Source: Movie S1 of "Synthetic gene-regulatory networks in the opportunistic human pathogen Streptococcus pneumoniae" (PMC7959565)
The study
The authors build synthetic gene circuits in the bacterium Streptococcus pneumoniae (strain D39V), using the repressors TetR (released by ATc) and LacI (released by IPTG). One circuit is a single-copy, chromosomal toggle switch in which each repressor blocks expression of the other.

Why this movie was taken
To follow live single cells carrying toggle switch 3 with separate reporters (strain D-TS3-PEPdiLK). Cells were grown for 8 h with both inducers, washed, and placed on a semi-solid agarose-medium pad without inducer at 30 °C. The legend gives 100 ng/ml ATc + 50 µM IPTG; the Methods give 200 µM IPTG, so the IPTG dose is unsure. Left panel: fluorescence overlay, GFP green (reports the high-TetR state) and mKate2 red (reports the high-LacI state); overlap appears yellow. Right panel: phase contrast of the same field. Images every 20 min for 5 h; the printed clock (h:min) runs from 00:00 to 05:00. Fluorescence was deconvolved. Scale bar 5 µm.

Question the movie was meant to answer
How does expression of the two reporters behave in individual cells and their descendants as they grow after the inducers are removed?

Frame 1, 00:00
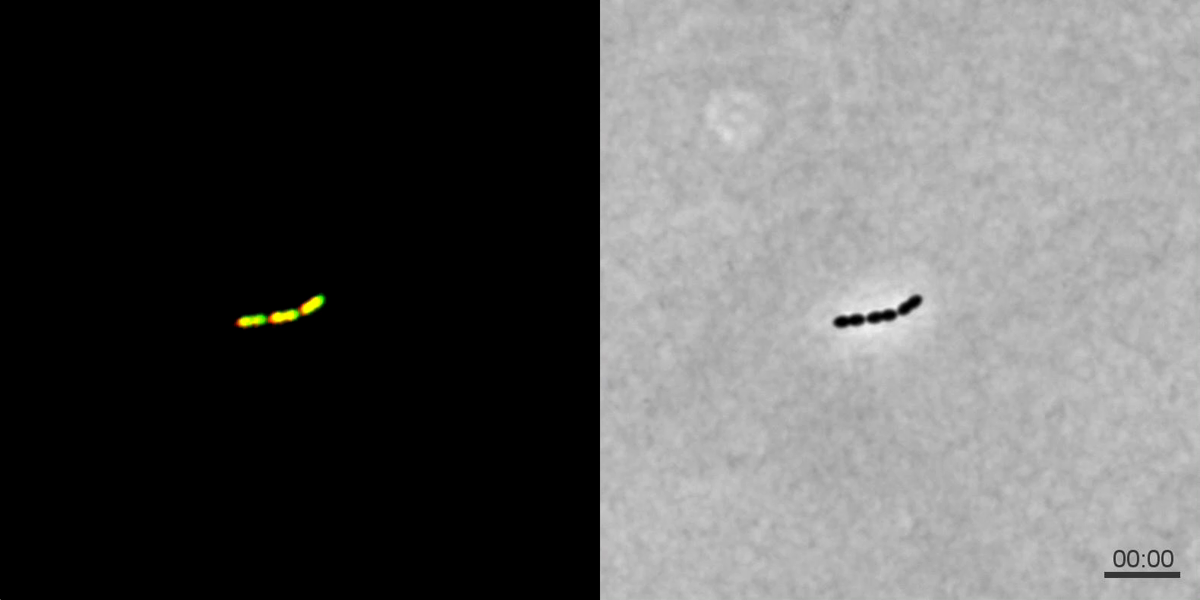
Six or so pneumococci, probably recent descendants of one cell, sit in a short chain of three pairs. Each pair has a waist where division is under way or just finished, and the daughters stay attached end to end. Every cell carries one chromosomal toggle switch, in which TetR shuts off LacI expression and LacI shuts off TetR expression. Left alone, this mutual repression should favour one of two states: high TetR, reported by GFP, or high LacI, reported by mKate2. For 8 h, ATc and IPTG disabled both repressors, so neither side could silence the other.

The cells still carry that history. All three pairs contain substantial GFP and mKate2 together, a mixed state; the GFP-rich and mKate2-rich ends repeat in the same direction in each pair, so they probably reflect channel offset, not polar localisation.

With the inducers washed away, the accumulated TetR and LacI should regain DNA binding and may at first repress both promoters. Growth then dilutes repressors and reporters alike, and small differences between cells could decide which side wins. Because fluorescent proteins are usually stable, the signal reports past synthesis as well as current promoter activity, so any choice should show with a delay. The movie asks whether descendants choose, when, and whether relatives agree.

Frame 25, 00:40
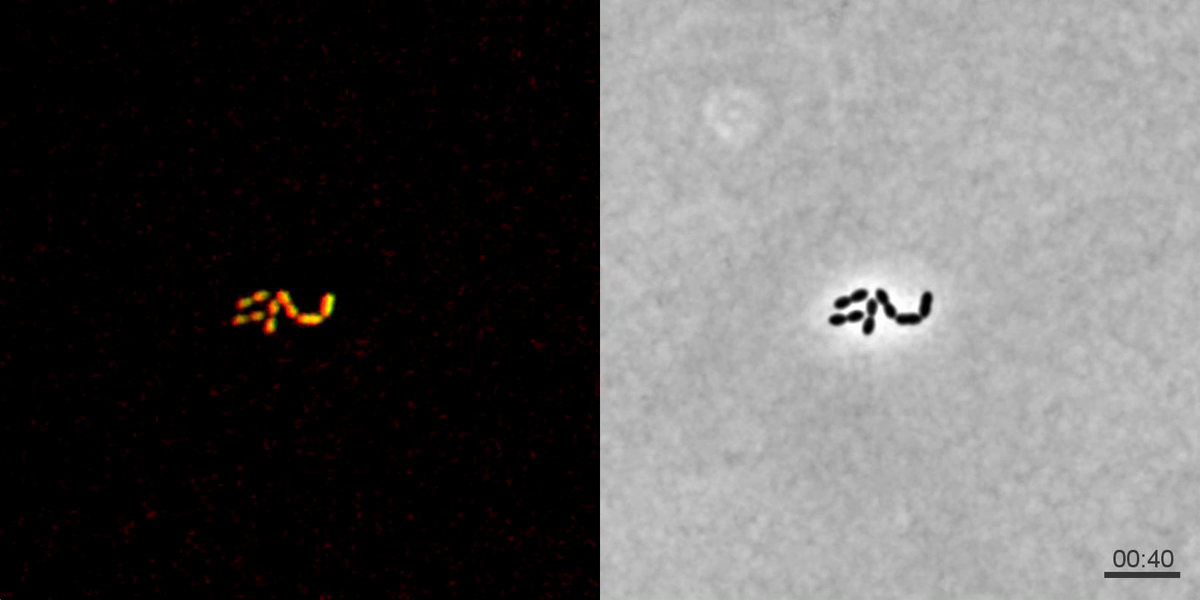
The microcolony grows through roughly one division round, while neither arm of the switch visibly wins. Each of the six cells has elongated and become a new pair or a constricting cell, giving about 10 to 12 compartments. Division is slightly out of step, with the two cells at one end still joined at shallow waists. The original chain has kinked at its septal junctions and partly come apart, probably because elongating cells push against one another while wall hydrolases cut the connecting wall.

All descendants still carry both GFP and mKate2. GFP in each cell has roughly halved while its total over the colony stays level, as expected if stable GFP is diluted and little new GFP is made. mKate2 hardly falls per cell, so its total appears to rise. The shift is already present at 00:20, before mKate2 background noise emerges, so rescaling is not the whole explanation, although saturation at the start makes its size unsure. It need not mean LacI is winning: mKate2 made before washout may still be maturing, since it matures far more slowly than GFP variants in budding yeast (PMC8938947). The cells have rotated, yet mKate2 edges keep facing the same way, strengthening the channel-offset explanation. Repressors are probably diluting too, but inherited reporter still masks any early choice.

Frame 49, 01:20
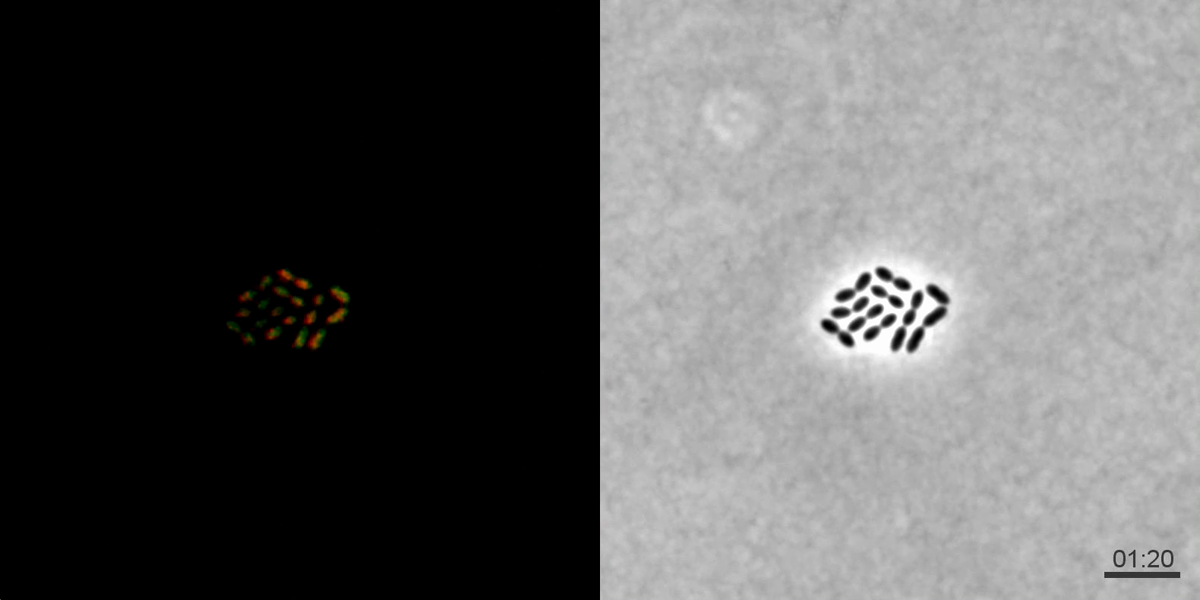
The colony completes about another round of division, and both reporters fade faster than dilution alone can explain. The 10 to 12 compartments become roughly 20. By 01:00 the early-dividing relatives already lie side by side, while the late-dividing end keeps a curved chain of about six cells; by 01:20 that chain too has broken into short pairs and single cells, so septal separation and growth pressure are packing the family into a compact patch.

Cell area rises about 1.8-fold from 00:40, which should lower stable protein by the same factor and leave the colony's total unchanged. Instead GFP falls about three-fold and mKate2 about four-fold per cell, and both totals roughly halve. Bleaching or background subtraction that removes weak signal probably supplies the rest. The fade still suggests that little new reporter is appearing, consistent with regained TetR and LacI repressing both promoters before dilution lets one side escape, but does not prove it.

Comparison within the frame is safer. Descendants of the late-dividing end remain longer and brighter in both reporters, probably because they inherited more and diluted it less. Some cells at the opposite end look faintly GFP-biased, but mKate2 persists in most cells and no lineage has clearly chosen a state.

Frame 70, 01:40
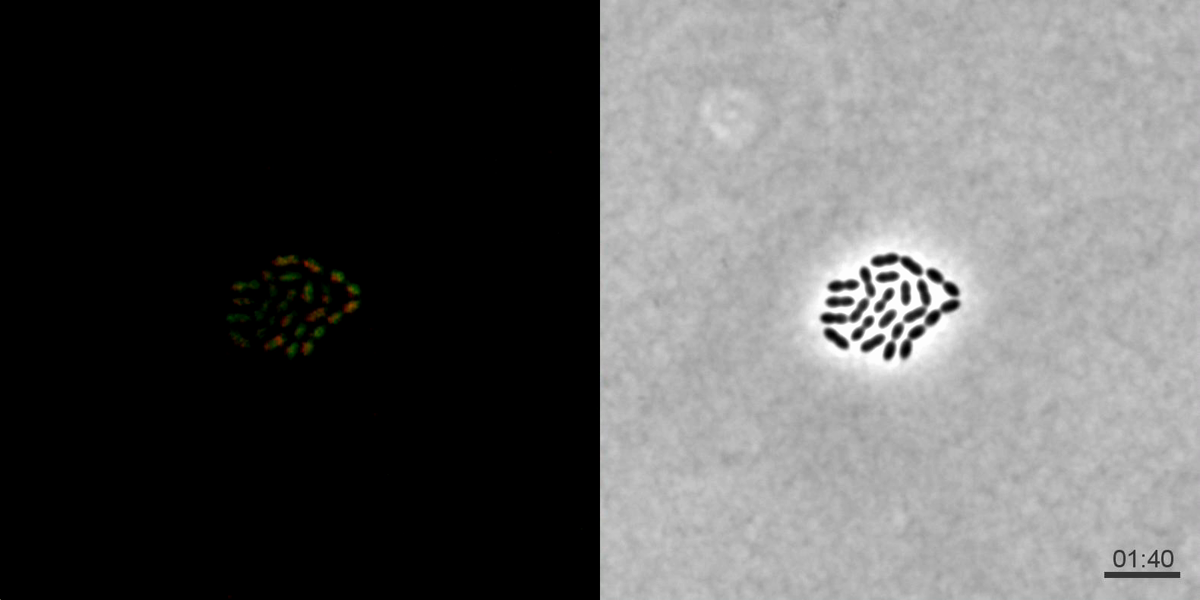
The colony keeps growing through its division cycle, and its balance of reporters tilts slightly toward GFP without a clear switch. The two ends of the family remain out of step. The long cells of the late-dividing end have split into short pairs, while many cells that were short ovals at 01:20 have elongated and are pinching at midcell. Cell growth, rather than septation itself, lowers the concentration of inherited repressors and reporters.

mKate2 has weakened most among the early-dividing relatives, several of which now look mainly GFP-positive but dim. The late-dividing branch still carries both reporters more brightly after splitting, so its brightness was not merely an effect of longer cells and probably reflects greater inheritance or less dilution.

A GFP bias could mean that TetR is beginning to hold down the LacI arm. However, unequal bleaching, maturation or display scaling could also produce it, and no cell shows a strong new rise in GFP.

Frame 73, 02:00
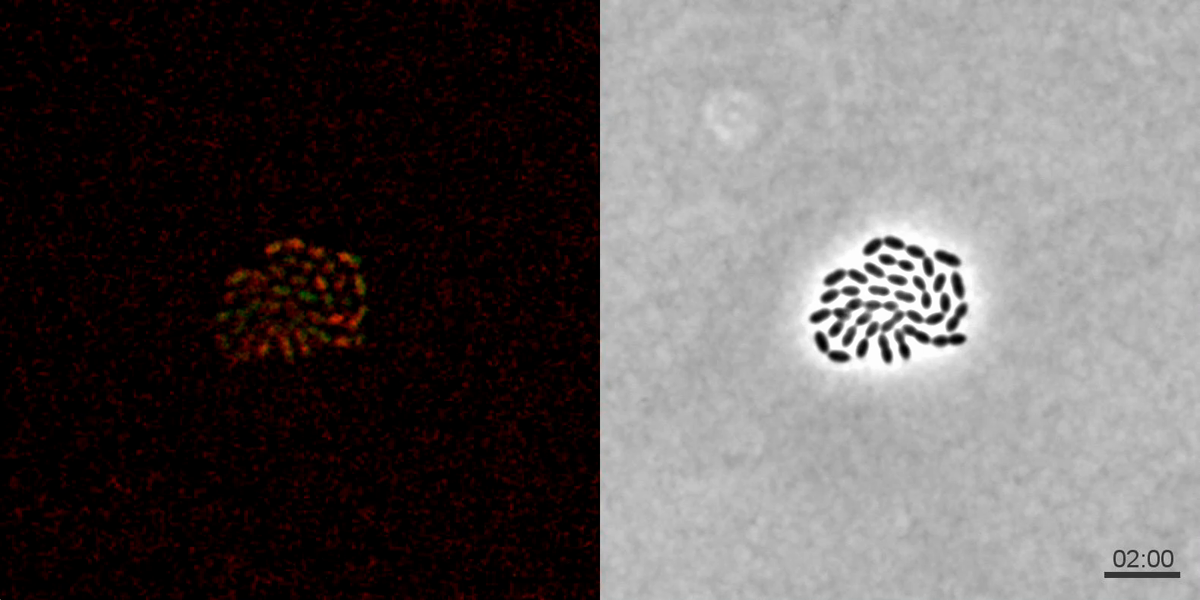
The pneumococci keep multiplying fast enough to dilute whatever repressor they inherited, and the toggle still shows no clear winner. Most cells that were pinching at 01:40 have split, giving about 45 compartments, while cells of the late-dividing branch have elongated and some are now constricting, so the lineages stay out of step. From about six at the start, this is close to three doublings. Stable protein without resynthesis would be between one-seventh and one-eighth of its starting level.

The GFP tilt noted at 01:40 now looks largely like processing: mKate2 reappears across the early-dividing relatives just as mKate2 noise returns in the empty background. Differences within this frame are more informative. Two or three interior cells look GFP-dominant beside mKate2-richer neighbours, and they remain so when the steady offset between the channels is removed. Cells richer in one reporter also tend less strongly to be richer in the other than they did before. This patchiness is probably early divergence, although noise at such low signal could still contribute. The late-dividing branch remains among the brightest.

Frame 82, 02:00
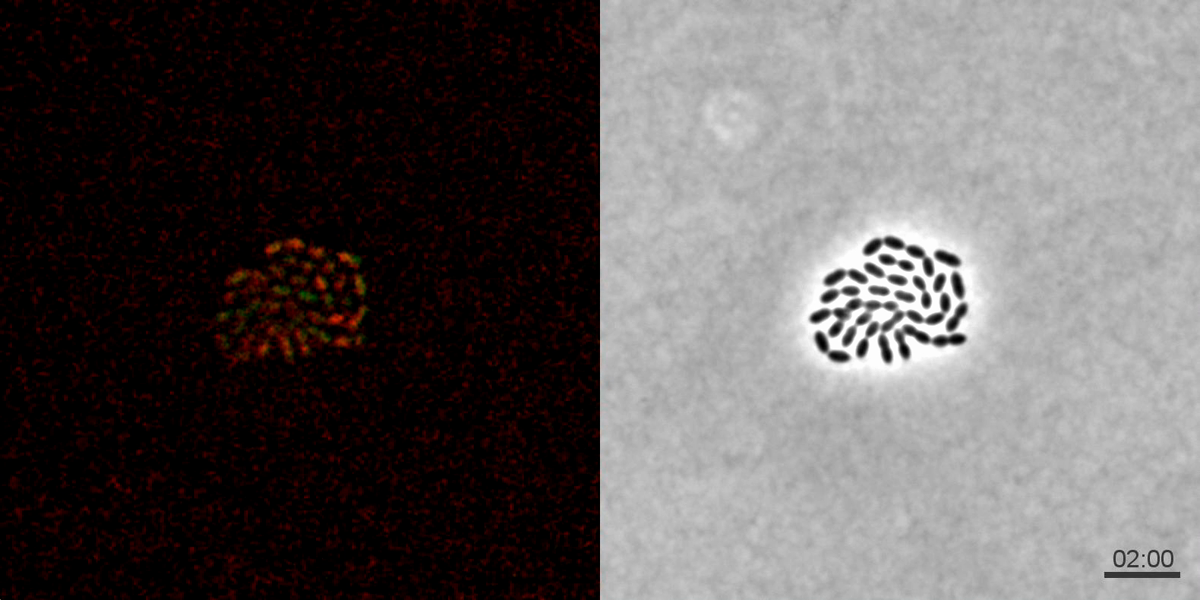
The colony has not visibly changed: the clock still reads 02:00, and the same roughly 45 compartments hold the same positions, constrictions and reporter balance. This is the same time point held on display, so no growth, dilution or switching can be inferred from it. The GFP-dominant interior cells and their mKate2-richer neighbours keep their pattern, but that is not a second measurement and does not make early divergence more likely.

The cell count so far does give the circuit's likely pace. Going from about six to 45 in two hours implies a doubling roughly every 40 minutes, so each 20-minute image covers about half a generation. If the repressors are stable, their concentration would fall by only about 30% per image without new synthesis. A real choice between TetR and LacI should therefore probably build over several images and persist among sister cells.

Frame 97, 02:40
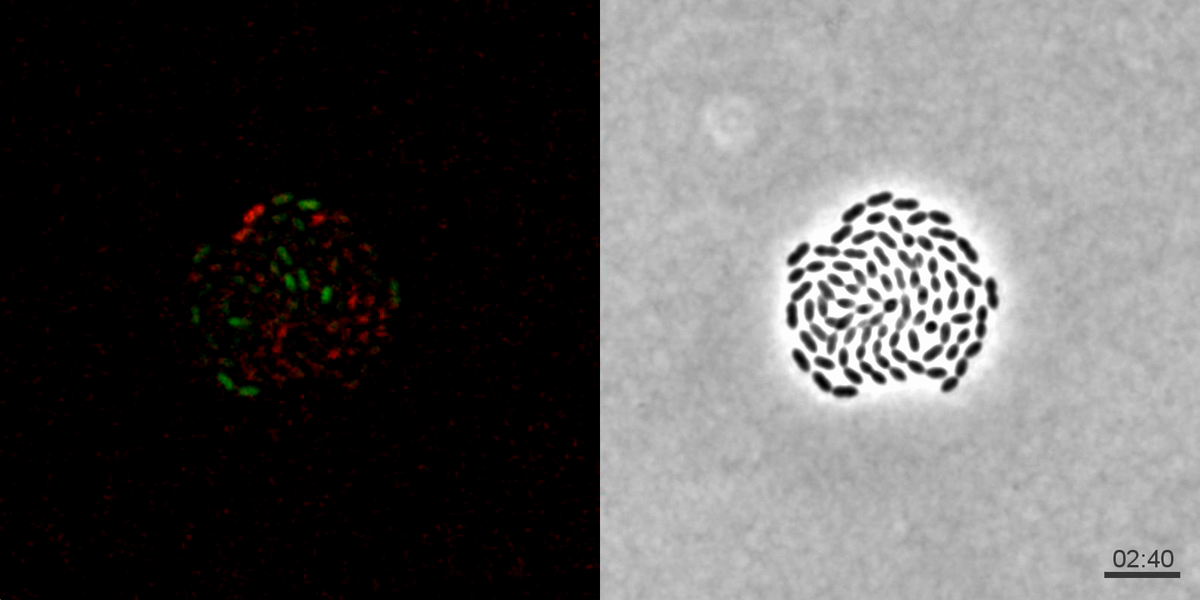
The toggle now appears to be resolving: GFP and mKate2, mixed in nearly every cell at the start, increasingly mark different cells. A cell's GFP level no longer predicts its mKate2 level. GFP-dominant cells form short pairs and small groups in the interior and at the colony edge, while an edge pair nearby is strongly mKate2-rich. The GFP-dominant interior cells of 02:00 probably gave the bright chain of four seen at 02:20; its members now lie apart, one a little away from the other three. The early patchiness was therefore probably real divergence.

The colony grows from about 45 to roughly 100 compartments, keeping the 40-minute doubling. Such dilution probably relieved the initial double repression, letting whichever repressor gained a slight lead block its rival and reinforce itself. Cells beside mKate2-rich cells tend to match them, consistent with sisters inheriting repressor.

GFP-rich cells stand out at 02:20, whereas strongly mKate2-rich cells appear only now. That order does not show that TetR wins first: mKate2 almost vanished at 02:20 probably through display processing, and slow maturation could delay it. Many cells remain dim, and some edge cells still carry both reporters, so commitment is incomplete.

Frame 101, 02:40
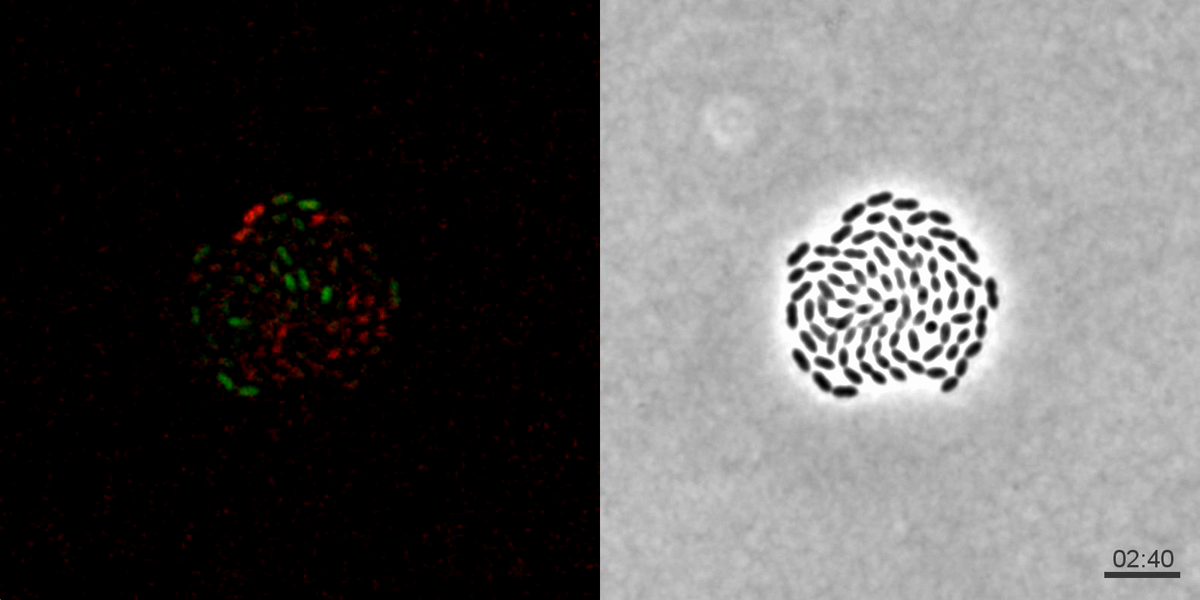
The colony does not visibly change: the clock still reads 02:40, and every pneumococcus keeps its position, constriction and reporter balance. This is the same time point held on display, so it neither confirms nor weakens the divergence I described.

The cell count does sharpen that reading. Going from about six cells to roughly 100 in 160 minutes is about four doublings, or one every 40 minutes on average, so stable inherited reporter would be near one-sixteenth of its starting level. Growth dilutes GFP and mKate2 equally, and all the founders carried both. Dilution alone therefore should not leave some cells rich in GFP and others in mKate2. The strongly one-sided cells have probably made new reporter from whichever arm of the switch escaped repression. In the dim cells, both arms may still be largely repressed, or new reporter may not yet have accumulated and matured.

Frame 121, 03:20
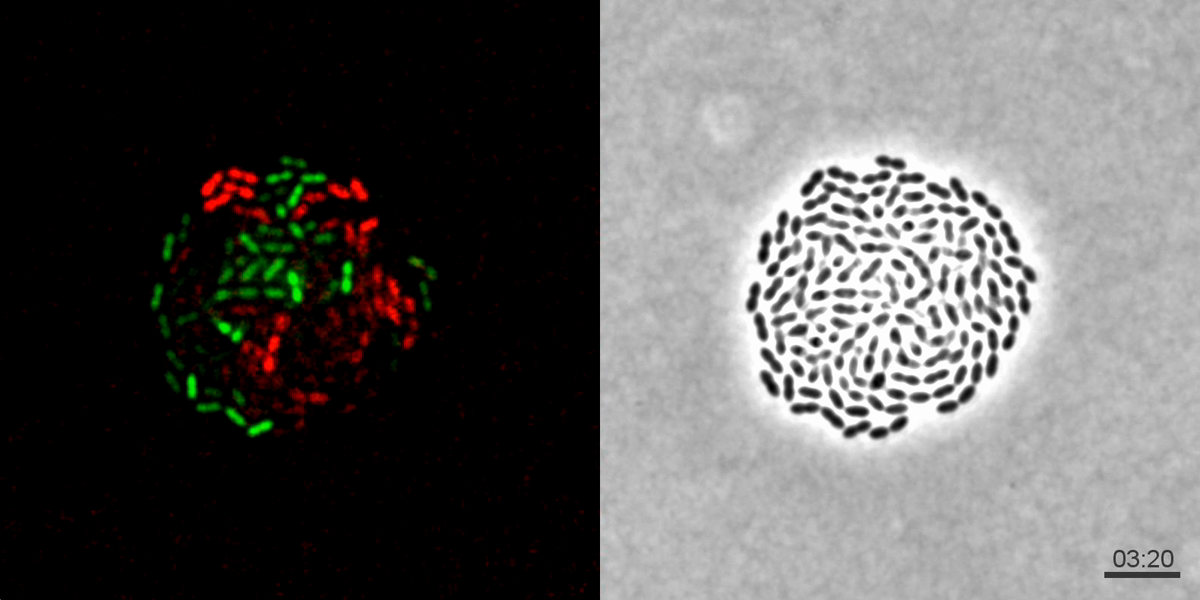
Both arms of the toggle now appear to be making new reporter, in different cells. GFP summed over the colony rises about five-fold from 02:40 while cell number does not quite double, to nearly 200. Dilution cannot raise a total, so GFP synthesis is outpacing growth, unless its display was rescaled; GFP stays below saturation over an unchanged, empty background, which makes that less likely. mKate2 also rises strongly, but its shifting background prevents measuring how much.

The states are also inherited. The mKate2-rich edge pair becomes a cluster of four by 03:00 and about twice that by 03:20, all still mKate2-rich, while the GFP-rich pair at the opposite edge extends into a GFP-rich row. Daughters probably receive enough of the winning repressor to keep the rival promoter shut and renew the same state. GFP-rich groups lie directly beside mKate2-rich ones, arguing against a simple position effect.

Of about 140 cells bright enough to score, some 120 now carry almost only one reporter. Commitment remains incomplete: many cells are dim, especially in a weakly mKate2-biased sector, a group at one stretch of edge is almost dark in both, and a few edge cells still carry both reporters.

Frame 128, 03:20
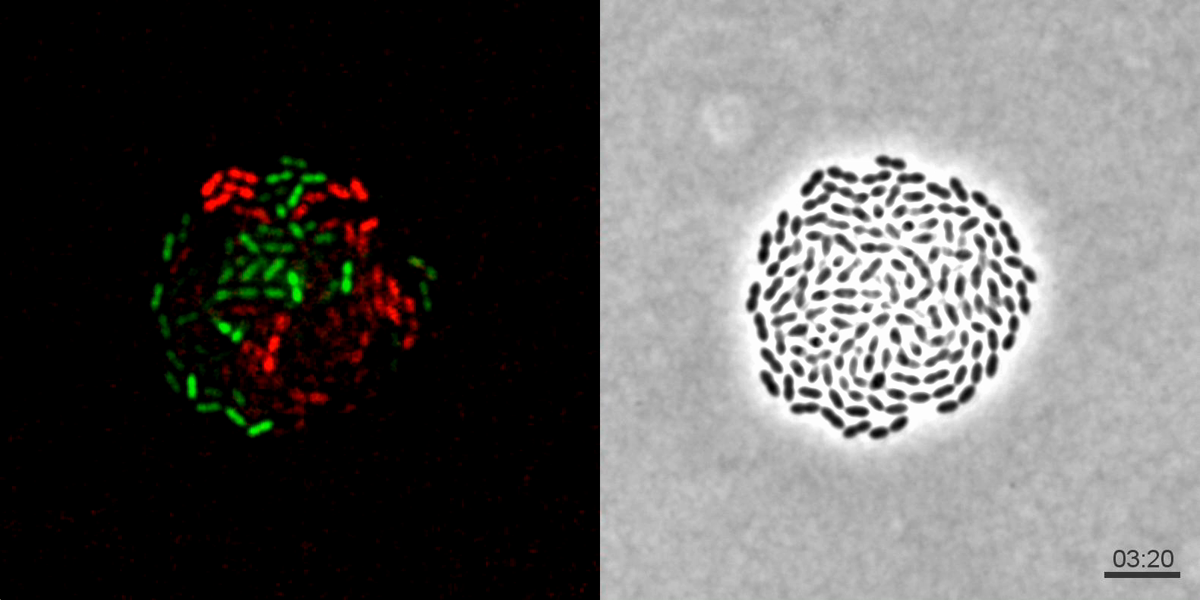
The colony does not visibly change: the clock still reads 03:20, and each pneumococcus keeps its position, constriction and reporter state. This is the same time point held on display, so it adds no evidence about further switching or inheritance.

The still pattern does help explain how the strongly one-sided cells lost their other reporter. Going from about six cells to 200 is roughly five doublings, so a stable inherited protein made by a silenced arm would be down to about one-thirtieth. Repression plus dilution could therefore remove GFP from mKate2-rich cells, and mKate2 from GFP-rich ones, without any active degradation. The GFP-rich cells also differ from one another, with bright pairs beside dimmer relatives. They may have committed at different times or be expressing the winning arm at different rates; a single time point cannot separate these.

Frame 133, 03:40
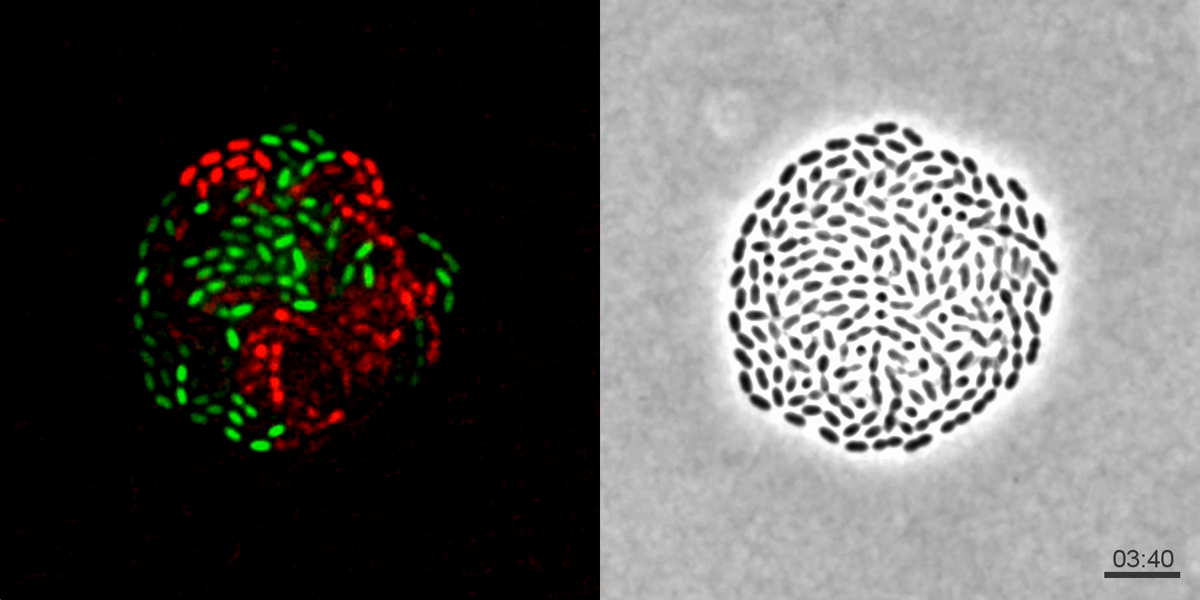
The pneumococci now mainly consolidate the states they have chosen, with each arm of the toggle renewing itself through another partial round of division. The colony grows by roughly a third, and many constricted pairs have separated into shorter cells. In the mKate2-rich edge cluster, about eight cells become ten or so, all still mKate2-rich. The interior GFP family also divides and spreads without a visible reversal. Both reporters stay strong despite this growth, so the winning promoters are probably still active, although display scaling limits comparison.

Commitment also spreads. The opposite-edge pair that still carried both reporters now looks GFP-dominant, as expected if TetR holds the LacI arm shut while old mKate2 is diluted. Much of the dim sector becomes more clearly mKate2-positive, suggesting late or weaker commitment to high LacI. Its haze partly reflects out-of-focus light, perhaps from tilted or overlapping cells, so individual states there are unsure. Some edge cells remain weak in GFP, so expression still varies within a state.

